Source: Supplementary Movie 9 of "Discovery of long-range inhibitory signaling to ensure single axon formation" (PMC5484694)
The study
The authors culture hippocampal neurons from embryonic day 15 mice and ask how a neuron comes to have one axon and several shorter processes, called minor neurites. They apply substances locally from a micropipette, and test the roles of calcium, RhoA and Rho-kinase.

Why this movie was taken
It is the vehicle control for local application of a Rho-kinase inhibitor (Y-27632), which is shown in a companion movie. Here DMSO, the solvent alone, is applied through a micropipette to the growth cone of one minor neurite of a polarized (stage 3) neuron. The images are transmitted light (differential interference contrast, 20x objective), in a single grey panel with no fluorescent marker. Frames are 5 min apart; there are 15 frames. No clock, scale bar or labels are visible in the first and last frames, and the exact time at which application began is not given. The movie was identified from the file order and caption; the frames carry no treatment label.

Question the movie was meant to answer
Does the length or shape of the neurite facing the pipette, or of the cell's other processes, change during local application of the solvent?

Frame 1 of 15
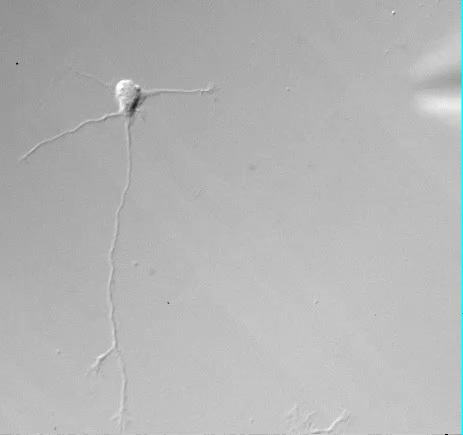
This young hippocampal neuron has already broken symmetry: one process has become the axon while the others remain minor neurites, the arrangement that defines stage 3. The axon is about four times as long as the neurite facing the pipette; it forks far from the soma, and its main shaft ends in a splayed growth cone just inside the edge of the field, so its length can be measured now but further growth could leave the view. Three shorter processes leave the soma: the one pointing at the pipette, which ends in a small growth cone with fine, filopodia-like projections, a longer one on the opposite side, and a very thin one.

In such neurons, microtubules support the shaft while actin turnover drives the growth cone, and minor neurites typically extend and retract with little net gain. RhoA, acting through Rho-kinase, promotes actomyosin contraction and is thought to restrain their growth. The companion movie blocks that kinase locally; here the pipette should deliver only DMSO, testing whether solvent, flow or the pipette itself alters growth.

The soma is compact and the shafts are smooth and unbeaded, so the cell looks healthy. The blurred pipette lies well beyond the facing growth cone, and a still frame cannot show whether solvent is reaching it.

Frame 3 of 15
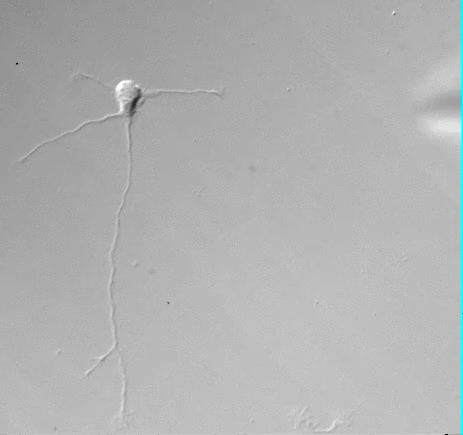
Over these 10 minutes the neuron remodels its growth cones while its overall polarity stays the same. The neurite facing the pipette gains roughly a tenth of its length: its cone narrows, then spreads again at a slightly more distant tip. A gain this small could be ordinary probing, in which actin filaments assemble and withdraw at the tip, so it is not evidence of a solvent effect.

Growth cones away from the pipette are at least as active. The axon's side branch changes from a splayed ending to a straighter, slightly longer process with a short side projection, and the very thin neurite now has a clearer shaft and a small spread tip, without clear lengthening; heavy compression of the first frames may have hidden part of it before. The longer opposite neurite barely changes.

The main axon's growth cone narrows against the field edge and then spreads again just inside it, with little net advance. The pipette has shifted sideways by about one soma width, which could alter local delivery.

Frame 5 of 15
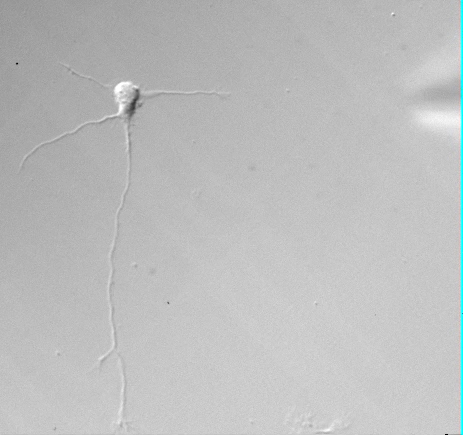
The neuron keeps growing at some tips while withdrawing another, the mixed behaviour expected of stage 3 processes probing independently. The very thin neurite, on the far side of the soma from the pipette, makes the clearest gain, about a third of its length, as its spread tip becomes a narrow, pointed one. The facing neurite's leading edge again advances, by less than a tenth, but as a faint, flattened projection while its firm shaft gains nothing. Because a neurite far from the source gains more, local solvent is a poor explanation for the facing one's modest advance.

The axon's side branch loses about half its thicker length, mostly in the first 5 minutes, leaving a faint strand ahead of the shortened tip, so its earlier extension was transient. This probably reflects actomyosin pulling back a weakly anchored, microtubule-poor tip; neither is visible here. The main axon's growth cone compacts and re-spreads with little net advance, while the opposite neurite's tip bends toward the axon's side.

Short, fine spikes also roughen the first stretch of the axon and the soma beside it, so actin-rich protrusion, inferred from shape, is starting at the base of the cell's longest process. The pipette has edged closer, so delivery may still not be constant.

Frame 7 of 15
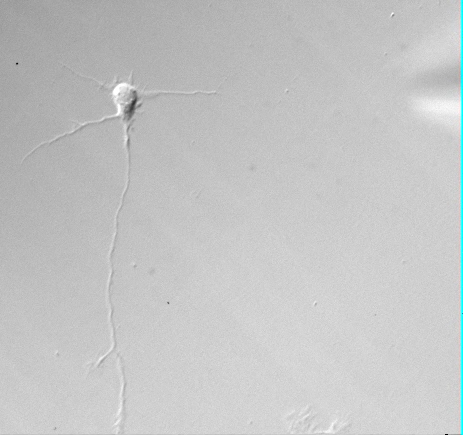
The neuron withdraws tips that had been advancing while its soma becomes more protrusive, so the earlier gains were largely transient. The facing neurite loses about 13% of its length over both 5-minute steps, leaving a bare tip from which a faint strand, probably a filopodium or retraction fibre, angles off to one side. In the second step the thin neurite far from the pipette thins abruptly to a faint strand that still reaches its former tip. Retraction on both sides argues against a purely local solvent effect, though the pipette has shifted again.

Meanwhile, fine filopodia-like spikes sprout around the soma and then gather on the first part of the thin neurite. The opposite neurite gains a small side protrusion that becomes spiky and moves outward while its tip shortens slightly, and the roughened axon base thickens. Three processes thus carry protrusive swellings leaving the soma. In unpolarized neurons, actin waves that start at the soma trigger myosin-dependent retraction of all neurites before a wave enters one (PMC13538037); this cell may be doing something similar, but DIC cannot identify actin.

The axon's side branch re-extends slightly with a splayed tip. The main growth cone spreads, then narrows and reaches the field edge, so further axon growth may be hidden.

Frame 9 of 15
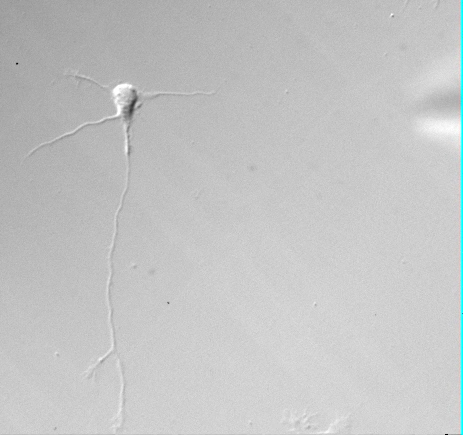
The neuron now rebuilds the thin neurite from its base outward, which supports the idea of growth-cone-like waves leaving the soma. The spikes that had gathered at its base are replaced, 5 minutes later, by a spiky swelling partway along the faint strand. In the next 5 it lies near the tip, with a thicker shaft behind it and a spread growth cone ahead. In other work such waves carry actin and associated proteins toward the tip; here their contents are inferred.

The opposite neurite's side protrusion did not simply vanish: in the first 5 minutes a smooth swelling lies farther out along the shaft, about two thirds of the way to the tip, and then becomes indistinct. Its tip meanwhile draws back, leaving a faint strand ahead. The thickening at the axon base moves more slowly, extending a spike from its leading edge and then losing it as the edge itself advances slightly. The soma loses most of its spikes, as if its protrusive activity had passed into the processes. The axon's side branch thickens and extends its splayed tip.

The facing neurite, which receives no visible swelling, holds its length with only a fine projection, although the pipette shifts sideways again, so this control shows no directed response so far. The main axon's growth cone again sits inside the field edge and has not visibly advanced.

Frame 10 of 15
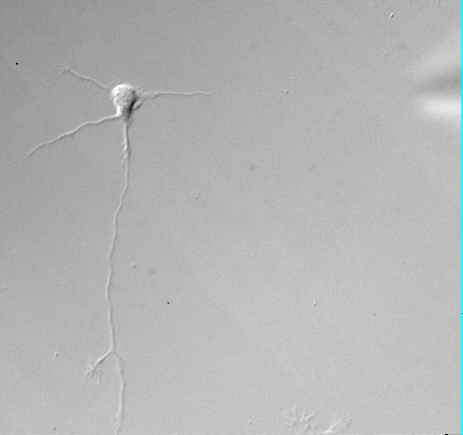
The growth-cone-like swelling in the thin neurite seems to have reached the tip: the spiky material just behind the end is gone, the shaft is slimmer, and a small spread growth cone remains. The tip barely advances, so this wave has restored a growth cone without adding much length. Other work disagrees on what arrival does: some neurites show a growth spurt as a wave arrives (PMC4805541), whereas in other cultures the growth cone enlarges without lasting elongation (PMC5741660). So far this neurite resembles the second case.

The thickening at the axon base splays into short spikes angled forward, toward the axon tip, and edges outward, so this swelling is still moving, though slowly. A small flap on the soma beside the facing neurite also enlarges, probably through local actin-driven protrusion. The axon's side branch fans out its growth cone without lengthening, which suggests exploration rather than shaft growth.

The facing neurite shortens by only about 5%, within its usual fluctuation, and keeps a faint strand ahead. It builds no growth cone even though the pipette now lines up with it better, so solvent still evokes no visible growth.

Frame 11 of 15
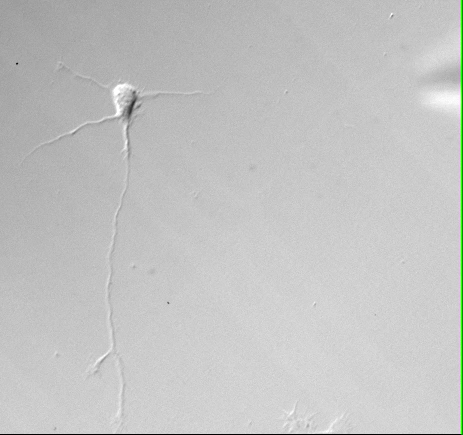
The neuron continues to trade small gains and losses among its processes, and the neurite facing the pipette is losing ground. Its thicker shaft shortens by roughly another tenth, leaving a faint strand ahead and still no growth cone. The faint strand suggests the tip is withdrawing from a membrane process that stays attached. The pipette remains roughly in line with it, so solvent delivery is not visibly promoting growth.

The thin neurite far from the pipette advances slightly behind a small forked tip, but its outer shaft thins. The wave's arrival has therefore brought at most a modest extension, perhaps with material spreading forward rather than adding shaft. The opposite neurite lengthens by a similarly small amount as a fine, curved tip.

The soma flap beside the facing neurite shortens but persists, while separate short spikes appear between it and the axon base, probably a new patch of actin protrusion. At the axon base, the thickening loses some spikes and compacts with little outward movement, while the side branch narrows its fanned growth cone.

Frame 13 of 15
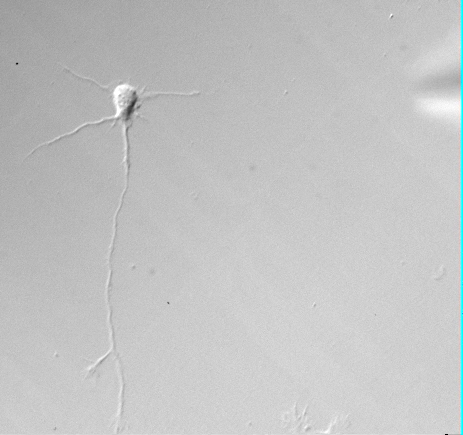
The neuron withdraws the facing neurite a little further and loses the thin neurite's growth cone, while its soma becomes protrusive again. The facing neurite nearly holds its length for 5 minutes, then shortens slightly, about 5% in all, ending in a small blunt swelling as the faint strand ahead largely disappears. Material may be collecting at a retracting tip, since no spread growth cone forms. The pipette shifts sideways and partly back, so delivery remains uncertain, but the solvent evokes no visible growth.

The thin neurite keeps its spread tip at first, then loses it and tapers to a fine strand whose end has moved little. What is lost is the rebuilt growth cone and some firm shaft rather than reach, so the wave's effect at the tip was transient. The opposite neurite changes little.

The axon-base swelling splays in place, then moves outward as it shrinks, leaving a thicker, smoother shaft behind it: a slow, intermittent wave. New spikes around the soma, mainly in the second 5 minutes, suggest another bout of actin protrusion. The side branch narrows and extends slightly. The main axon's growth cone narrows and reaches the field edge, so any further advance may be hidden.

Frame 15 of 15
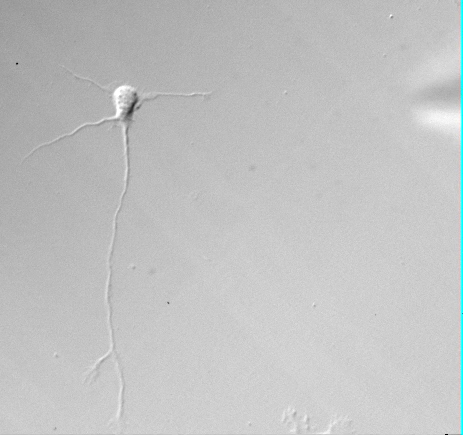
The neurite facing the pipette reverses its decline. It gains only slightly in the first 5 minutes, then extends by roughly a fifth in all and ends in a small forked growth cone. The blunt swelling I read as a retracting tip may instead have held material for regrowth. By my earlier estimates, this returns it to about its starting length, so over 70 minutes it fluctuates with little net growth and no sustained solvent response. One cell with a drifting pipette cannot exclude a small effect.

The swelling on the first part of the axon keeps travelling: its front moves outward by roughly another half soma width, mostly in the first 5 minutes, while it loses its spikes and spreads out, leaving the shaft behind it thicker than the shaft beyond. The wave is therefore fading in shape rather than halting where it was. A long spike grows from the soma beside the axon base, where a short one stood before, and is gone 5 minutes later along with many other soma spikes, so this protrusive bout was brief.

The axon's side branch fans into finger-like projections and extends slightly, while the main growth cone re-spreads inside the field edge. The thin neurite stays faint and the opposite one nearly steady; the axon remains dominant, so polarity is preserved.

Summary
This stage 3 hippocampal neuron stays polarized while its growth cones probe, withdraw and rebuild. Microtubules are known to support such shafts, while actin and myosin remodel the tips; DIC shows only the resulting shapes. From 0 to 20 min, the facing neurite's leading edge advances by roughly a sixth, and the very thin neurite also extends. By 30 min both have weakened, while spikes sprout around the soma and swellings leave it along three processes. One passes outward along the opposite neurite between about 25 and 35 min and then fades. Another travels along the thin neurite between 30 and 45 min and restores its growth cone, which is lost again by 60 min. The third, on the first part of the axon, roughens the shaft from about 20 min and creeps outward in steps, still advancing in the last 10 min as it loses its spikes. The facing neurite shortens until 60 min, then regrows to near its starting length. The axon's side branch withdraws by 20 min and later re-extends. The main axon's growth cone repeatedly narrows and spreads near the field edge, with little net advance, and the axon remains dominant.

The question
The facing neurite changes length and shape during the recording but shows no sustained growth or shape change attributable to solvent. It advances by frame 5, shortens by about 30% from that peak by frame 13 and returns to about its initial length in frame 15, with a small forked growth cone. Other processes also fluctuate: the thin neurite extends, weakens and is rebuilt, the axon's side branch retracts and regrows, and the opposite neurite changes little overall. In the companion movie, by contrast, the neurite facing the Rho-kinase inhibitor lengthens by nearly half in the same 70 min and keeps a large, spread growth cone. The movie therefore serves as a control but answers the question only partly: one cell, a drifting pipette, unconfirmed delivery and an unknown application start cannot exclude a small or brief effect.

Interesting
First, the thin neurite's travelling swelling rebuilds a growth cone without lasting extension (frames 7 to 12), while the axon swelling moves much more slowly. Waves are reported to widen the shaft and raise microtubule growth and transport (PMC4805541), yet elsewhere they add no net length (PMC5741660), so a wave may need stable microtubules behind it to become shaft. I am fairly confident of the movement, less so of its cause. Similar spiky swellings travel along the axon in the companion movie, so solvent alone need not cause them. Imaging labelled actin and microtubules together would test this.

Second, soma spikes appear around frames 6 to 7, as the facing and thin neurites weaken and swellings leave the soma, and again around frames 12 to 14. In unpolarized neurons, soma-born actin waves pull back all neurites before one is favoured (PMC13538037); a weaker form may persist at stage 3. Confidence is low with two bouts in one cell; frequent imaging of actin, myosin and RhoA activity in many cells would test it.

Third, the facing neurite retracts leaving a faint strand, then regrows. The longest-lasting strand angled away to one side, while regrowth followed the neurite's old axis over the stretch just vacated, so the strand itself probably did not serve as the track. Adhesive residue on the vacated stretch might have. Confidence is low; adhesion and membrane imaging could test it.

